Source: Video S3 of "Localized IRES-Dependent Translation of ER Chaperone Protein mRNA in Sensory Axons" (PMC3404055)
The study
The authors put bicistronic reporter mRNAs into cultured dorsal root ganglion (DRG) sensory neurons from adult rats and test whether axons can start translation internally, without the mRNA cap. mCherry is the first (cap-dependent) reading frame; eGFP is the second, placed after the sequence under test. Both carry a myristylation signal to limit diffusion, and the calreticulin 3′UTR targets the mRNA to axons.

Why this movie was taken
It is a photobleaching (FRAP) test of the construct with the viral EMCV IRES between the reporters, by its caption without inhibitor. Live confocal imaging, 48-72 h after transfection. The caption gives the channel as eGFP; colours are an intensity spectrum, white brightest, not different markers. The white box marks the bleached region; the arrow marks the terminal axon where signal was measured. One frame per min, printed clock 0 to 30 min: 2 min before bleaching, 28 min after. Scale bar 50 µm. File order and caption agree on the identity, but no label in the frames confirms construct, channel or treatment.

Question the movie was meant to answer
After bleaching, does eGFP signal in the distal axon change over time, and where?

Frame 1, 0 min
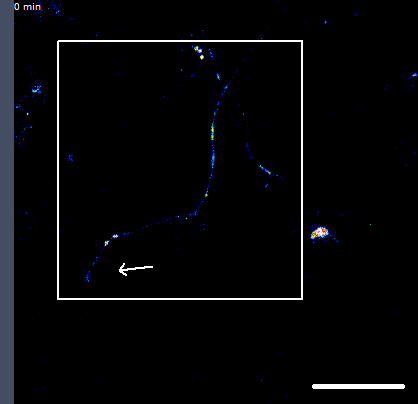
This is the distal axon of an adult rat sensory neuron, an outpost that carries its own mRNAs, ribosomes and translation factors and so can make some proteins far from the cell body. The calreticulin 3′UTR should bring the reporter mRNA here. Ribosomes would read mCherry from the cap, while the EMCV IRES, known from other work to recruit them through eIF4G and eIF4A without the cap-binding protein eIF4E, should start eGFP internally. Myristoylation tethers eGFP to membrane, keeping it near where it was made.

Before bleaching, the axon holds a modest, patchy pool of eGFP: one stretch of mid-shaft is richer, two strong puncta sit behind the tip, and the tip itself fans out into a dim, splayed patch about 4 by 7 µm. Such a spread end probably marks a growth cone, though membrane label alone cannot prove it. The richer patches could be membrane-rich varicosities, vesicles or sites of synthesis; one frame cannot separate these. A second, fainter process crosses the shaft, and the bright bodies off the axon are unidentified.

Bleaching will erase this older pool across more than 100 µm of axon. Slow membrane diffusion could hardly refill the tip from outside within 28 minutes, but fast vesicle transport could. Return at the terminal would therefore suggest local synthesis without proving it.

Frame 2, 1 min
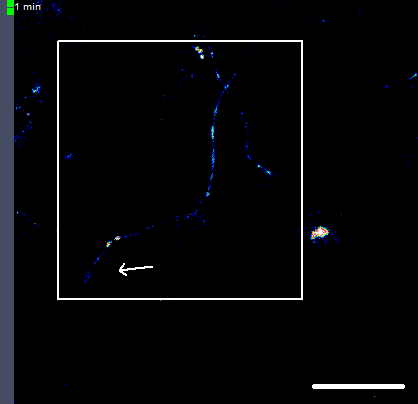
The axon holds its eGFP pool roughly steady over this last minute before bleaching: the richer mid-shaft stretch stays in place, the terminal remains dim, and the speckle along the shaft changes no more than expected from noise in so weak a signal. Synthesis, delivery and loss are therefore either balanced or too slow to show in a minute.

The two strong puncta behind the tip shift by only about 1 µm, together and partly sideways, so this short piece of axon probably flexed. In other neurons, fast-transported vesicles cover around 1 µm per second, so these puncta are unlikely to be in sustained transit. They look more like anchored material, perhaps membrane-rich varicosities or stalled organelles, though local synthesis there remains possible. Fainter moving carriers could still be missed at one frame per minute.

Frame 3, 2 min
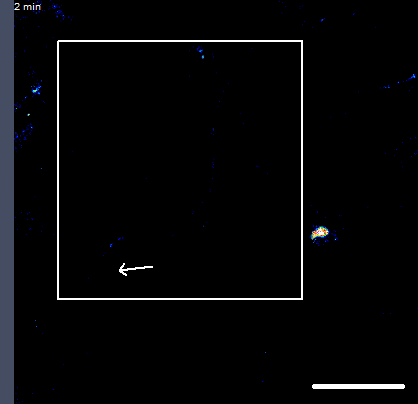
The laser has wiped out most of the axon's fluorescent eGFP, while the protein itself presumably remains in place, now dark. The loss is confined to the bleached region: a bright body just outside it and the processes beyond keep most of their signal, so a general drop in excitation or focus cannot explain it.

Faint eGFP remains along the once-richer mid-shaft and at the two puncta behind the tip, while the terminal is almost blank. Because these traces lie where the pool was strongest, they are most simply unbleached remnants, not new protein. The puncta sit within about 2 µm of their earlier place, which supports anchored material.

Axonal mRNA and ribosomes probably survive, though light damage cannot be excluded. eGFP needs minutes to tens of minutes to mature after synthesis, so early recovery could include molecules made before the bleach but not yet fluorescent, or bleached molecules reverting from a dark state.

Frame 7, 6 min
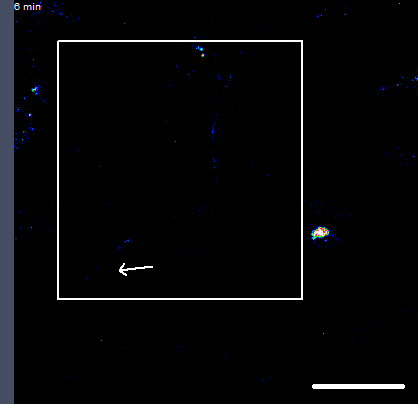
The axon regains a little fluorescent eGFP along its once-richer mid-shaft. The stretch brightens within the first minute after the bleached frame, then stays patchy but more continuous. No front advances from the proximal edge of the bleached region; signal instead reappears where the pool was strong before, which hints at in-place recovery, though delivery to favoured membrane sites remains possible. So early a rise more likely reflects maturation of eGFP made before the bleach, or molecules leaving a dark state, than completely new synthesis. The crossing process also shows some faint return.

The terminal gains only scattered specks, no more than flicker, so local production there is still undetected.

The two puncta behind the tip move together by about 4 µm, obliquely to the axon, fast at first and then slowing, with little brightening. Bodies outside the bleached region hold still, so this axon segment probably flexed, carrying attached material, rather than transporting each punctum separately.

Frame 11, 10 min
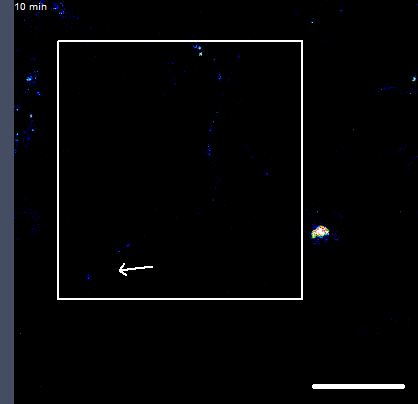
The axon's terminal now shows its first hint of regained eGFP: a weak patch ahead of the two puncta recurs in about the same place in every frame from 7 to 10 min, most elongated at 9 min. It sits near the detection limit, so this is a candidate for local recovery, not a measured rise. No bright front reaches it from the shaft, although sparse carriers could pass unseen. At about 8 min after bleaching, newly made eGFP could only be starting to fluoresce, so maturation of older protein remains at least as likely.

The mid-shaft gains nothing further; its brightest spots merely shift. An early rise followed by a plateau fits dark-state reversal, or a small maturing pool, better than sustained synthesis there.

The puncta drift another 2 µm together without clear brightening, still behaving as anchored material. Outside the bleached region, an unidentified cluster creeps about 6 µm past a stationary neighbour, too slowly for sustained fast transport.

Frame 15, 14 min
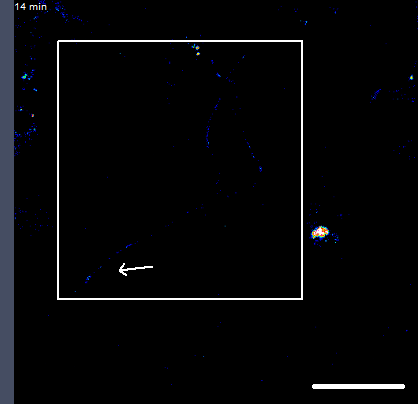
The terminal axon now regains eGFP more convincingly. The weak patch near the tip strengthens from 11 min and stays within about 1 µm of its place, and by 14 min a dotted trail marks the distal shaft from behind the two puncta to beyond the patch. Signal in the terminal now averages a little over half of its modest starting level. Twelve minutes after bleaching, newly translated eGFP could be starting to fluoresce, so local synthesis has become more plausible; older, maturing protein could look the same.

No front crosses the shaft, and the link toward the mid-shaft is sparse and appears after the patch. A fixed patch argues against one passing carrier but not against vesicles unloading there. The mid-shaft stays at about a tenth of its starting level, so recovery is no longer uniform along the axon.

The crossing process also gains from 11 min, to nearly twice its level of the minutes before, so the return is not special to the terminal. A large unbleached body outside the region stays steady, which makes a general focus change an unlikely cause. The two puncta have stopped drifting, which fits an axon segment that has settled after flexing.

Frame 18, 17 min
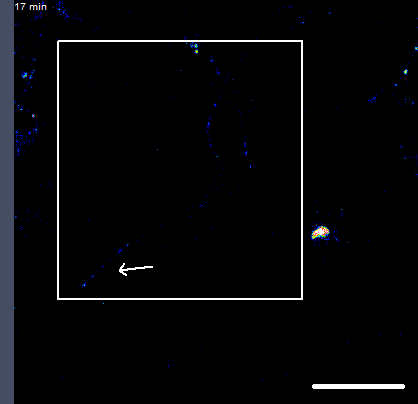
The axon keeps its recovering eGFP and shows it over more of its length. Sparse dots now bridge the bend between mid-shaft and the distal arm, while the mid-shaft itself still holds a plateau near a tenth of its starting level. The brighter of two arms that meet near the proximal edge of the bleached region gains more, from about a fifth to nearly two fifths of its start. It may belong to the shaft or to the crossing process, so some entry from outside is possible. Fifteen minutes after bleaching, newly made, maturing eGFP could contribute too, as could older protein becoming fluorescent.

The terminal redistributes eGFP rather than clearly gaining more. Its patch brightens in place at 15 min, stretches at 16, and at 17 the brightest spot lies about 4 µm nearer the tip, so the patch is no longer fixed; membrane carriers, uneven filling or a moving tip could shift it. Weak signal had reached about as far at 9 min, so this alone is not evidence of growth.

The crossing process swings sideways about 5 µm with its spots still in order, fitting neurite flexing rather than cargo transport.

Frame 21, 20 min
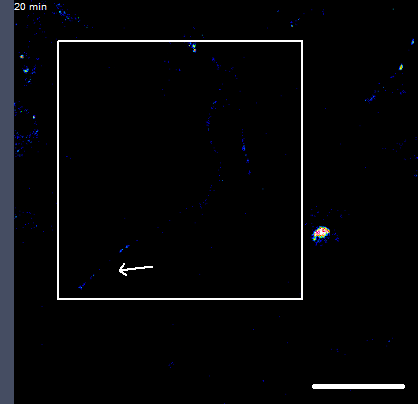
The axon holds on to its recovered eGFP but gains little more. Signal in the mid-shaft and the bend rises and falls between frames: the bend is almost blank at 19 min and sparsely dotted again at 20. The bridge at 17 min is therefore near the detection limit and cannot be read as delivery from the shaft.

The terminal eGFP persists 18 minutes after bleaching, and the axon's end now looks like an advancing tip. At 19 min the terminal signal spreads into a small splayed patch like the one before bleaching, but about 7 µm farther out. Its brightest spot has crept about another 2 µm along the axon since 17 min, far slower than sustained fast transport. Growth of the axon would explain both the shape and the shift; slow membrane redistribution or stretching remains possible. The two puncta stay in place and look slightly stronger at 20 min, a possible local gain that needs to persist.

Newly made eGFP could now be contributing, alongside older maturing protein.

Outside the bleached region, two bright spots on one process shift about 4 µm together, mostly sideways, so that neurite probably flexed.

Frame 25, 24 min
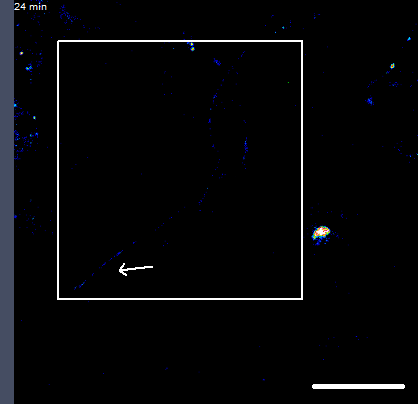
The terminal axon now holds its eGFP as a more even thread than as separate spots. At 21 to 22 min its signal is briefly the strongest since bleaching, near four fifths of the starting level, while the splayed end is still visible. By 24 min dots fill most of the gap between the puncta and the tip and total signal falls back to its earlier range, so this is mainly spreading. Lateral spread in the membrane, or new eGFP fluorescing at many sites, could produce it, as could slight changes in focus. The puncta stay distinct at 22 and 23 min and flatten into the line only at 24.

The farthest signal lies 2 to 3 µm nearer the tip while the puncta hold their place, so straightening of that segment cannot account for it. Slow extension fits; filling of existing membrane remains possible.

Faint dots along the thinner arm at the region's proximal edge strengthen at 22 min. Such dots have come and gone there since about 8 min, as early as the terminal signal, so sparse entry from outside cannot be excluded by timing.

Beyond the bleached region, a stretched cluster compacts by 21 min as a bright spot on the same process shifts about 5 µm sideways; that neurite probably bent.

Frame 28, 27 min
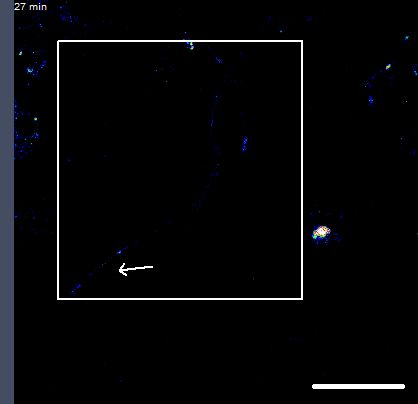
The axon keeps its recovered eGFP 25 minutes after bleaching, without a clear further rise. The even terminal thread still shows at 25 min but does not last: by 26 to 27 min eGFP is again concentrated near the old puncta and toward the tip, with sparse dots between. Membrane-rich sites holding myristoylated eGFP could explain this, as could local synthesis beside them.

The farthest signal steps about 3 µm tipward between 25 and 26 min and stays roughly there, while the puncta do not move. Added to earlier advances, this makes slow axon extension more plausible, but filling of a dim tip would look similar.

The mid-shaft stays finely dotted, and sparse dots continue around the bend into the distal arm, each at only about a tenth of its starting level. The terminal stands apart at nearly two thirds of its own, so visible recovery is still uneven along this axon. No delivery front links shaft and terminal; single carriers could be missed.

The crossing process now pulls back its visible end by about 9 µm from 24 to 27 min, and its eGFP gathers into one short segment near that end. Withdrawal of the neurite probably packs its membrane together, so the brighter segment need not mean new protein.

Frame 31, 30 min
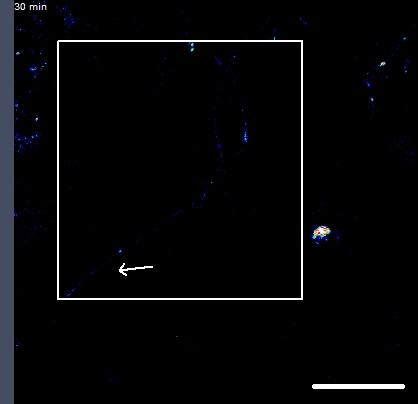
The axon ends the recording with its recovered eGFP retained at the terminal, 28 minutes after bleaching, but without a clear late rise. At the old puncta, eGFP gathers into one compact spot that grows brighter while the total around it stays level, so this looks like concentration, not new protein. The terminal signal thins at 28 min and returns as fine dots near the tip. Its farthest point lies about 2 µm nearer the tip, continuing the slow advance; extension is the likelier reading, though filling of a dim tip is not excluded.

Sparse dots persist around the bend and are clearest at 30 min. The distal arm has thus crept up to roughly a sixth of its starting signal, too patchily to establish delivery.

The crossing process keeps withdrawing, its visible end another 5 µm back by 30 min, and its short end segment brightens at 28 min and stays brighter while unbleached bodies do not. Part of this is probably membrane packing as the process shortens. Its whole visible signal also rises, so transport or synthesis may contribute, although packing can lift signal too dim to see above the display threshold.

The early, locally retained terminal return fits IRES-driven translation, but maturation or sparse delivery fits too. Comparison with a translation inhibitor would be needed to separate new synthesis from these.

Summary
The distal axon of an adult sensory neuron can translate mRNAs locally. Here the calreticulin 3′UTR should deliver the reporter mRNA, the EMCV IRES should start eGFP without the cap, and myristoylation should hold eGFP near its source. At 0-1 min the axon held a patchy pool, rich in mid-shaft and at two puncta, with a dim, splayed tip that looks like a growth cone. Bleaching at 2 min erased most of it. Mid-shaft signal returned to about a tenth of its start within a minute and stayed there, more like dark-state reversal or maturing older eGFP than synthesis. A terminal patch appeared at 7-10 min, reached a little over half of the starting level by 11-14 min, peaked briefly at 21-22 min, then redistributed with little net gain. The puncta stayed near a tenth; the distal arm crept up to about a sixth. The crossing process regained signal from 11 min, then withdrew its visible end and packed its eGFP into a bright segment by 28-30 min. Meanwhile the distal axon straightened and its tip moved outward.

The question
Partly answered. After bleaching, eGFP does change in the distal axon: near absent at 2-6 min, it appears weakly at the terminal at 7-10 min, more convincingly at 11-14 min, and persists at roughly 55-75% of its dim starting level to 30 min. No bright front links shaft to tip, so local recovery is plausible. In the paper's companion movie of the same construct with anisomycin, the terminal at the arrow stays at under 1% of its start, while some shafts still regain a small signal within minutes. This supports a translation-dependent terminal return and an early shaft rise that does not need synthesis, but it compares single axons. The signal sits near the detection limit, the axon moves, and sparse carriers could be missed. Other bleached stretches, including an arm at the proximal edge and the crossing process, also regain signal, so recovery is not confined to the terminal, and this movie alone cannot separate IRES-driven synthesis from maturation or transport.

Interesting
1. The axon probably extends. Its visible end advances about 12 µm, nearly all between 14 and 30 min (about 0.8 µm/min), while the puncta behind it stay in place, so straightening is insufficient. The splayed end reappears farther out at 19 min, as an advancing growth cone would. Confidence is moderate to good; a dim tip could still have filled. A membrane dye or transmitted light would show the outline.

2. The crossing process withdraws. Its visible end moves about 14 µm back toward the crossing point from 24 to 30 min, and its eGFP gathers into one bright segment, so part of that brightening is probably packed membrane, not new protein. Confidence in the withdrawal is moderate, because a thin remnant could lie below detection, and in the cause of the gain low. A membrane marker, an upstream bleached barrier and an inhibitor would distinguish these.

3. A bright spot on an unbleached process outside the region shifts about 17 µm between 14 and 30 min, near 1 µm/min. This could be neurite movement or slow cargo drift; I favour movement, because the process carrying it also bends, with low confidence. Faster imaging with membrane and organelle markers would tell.

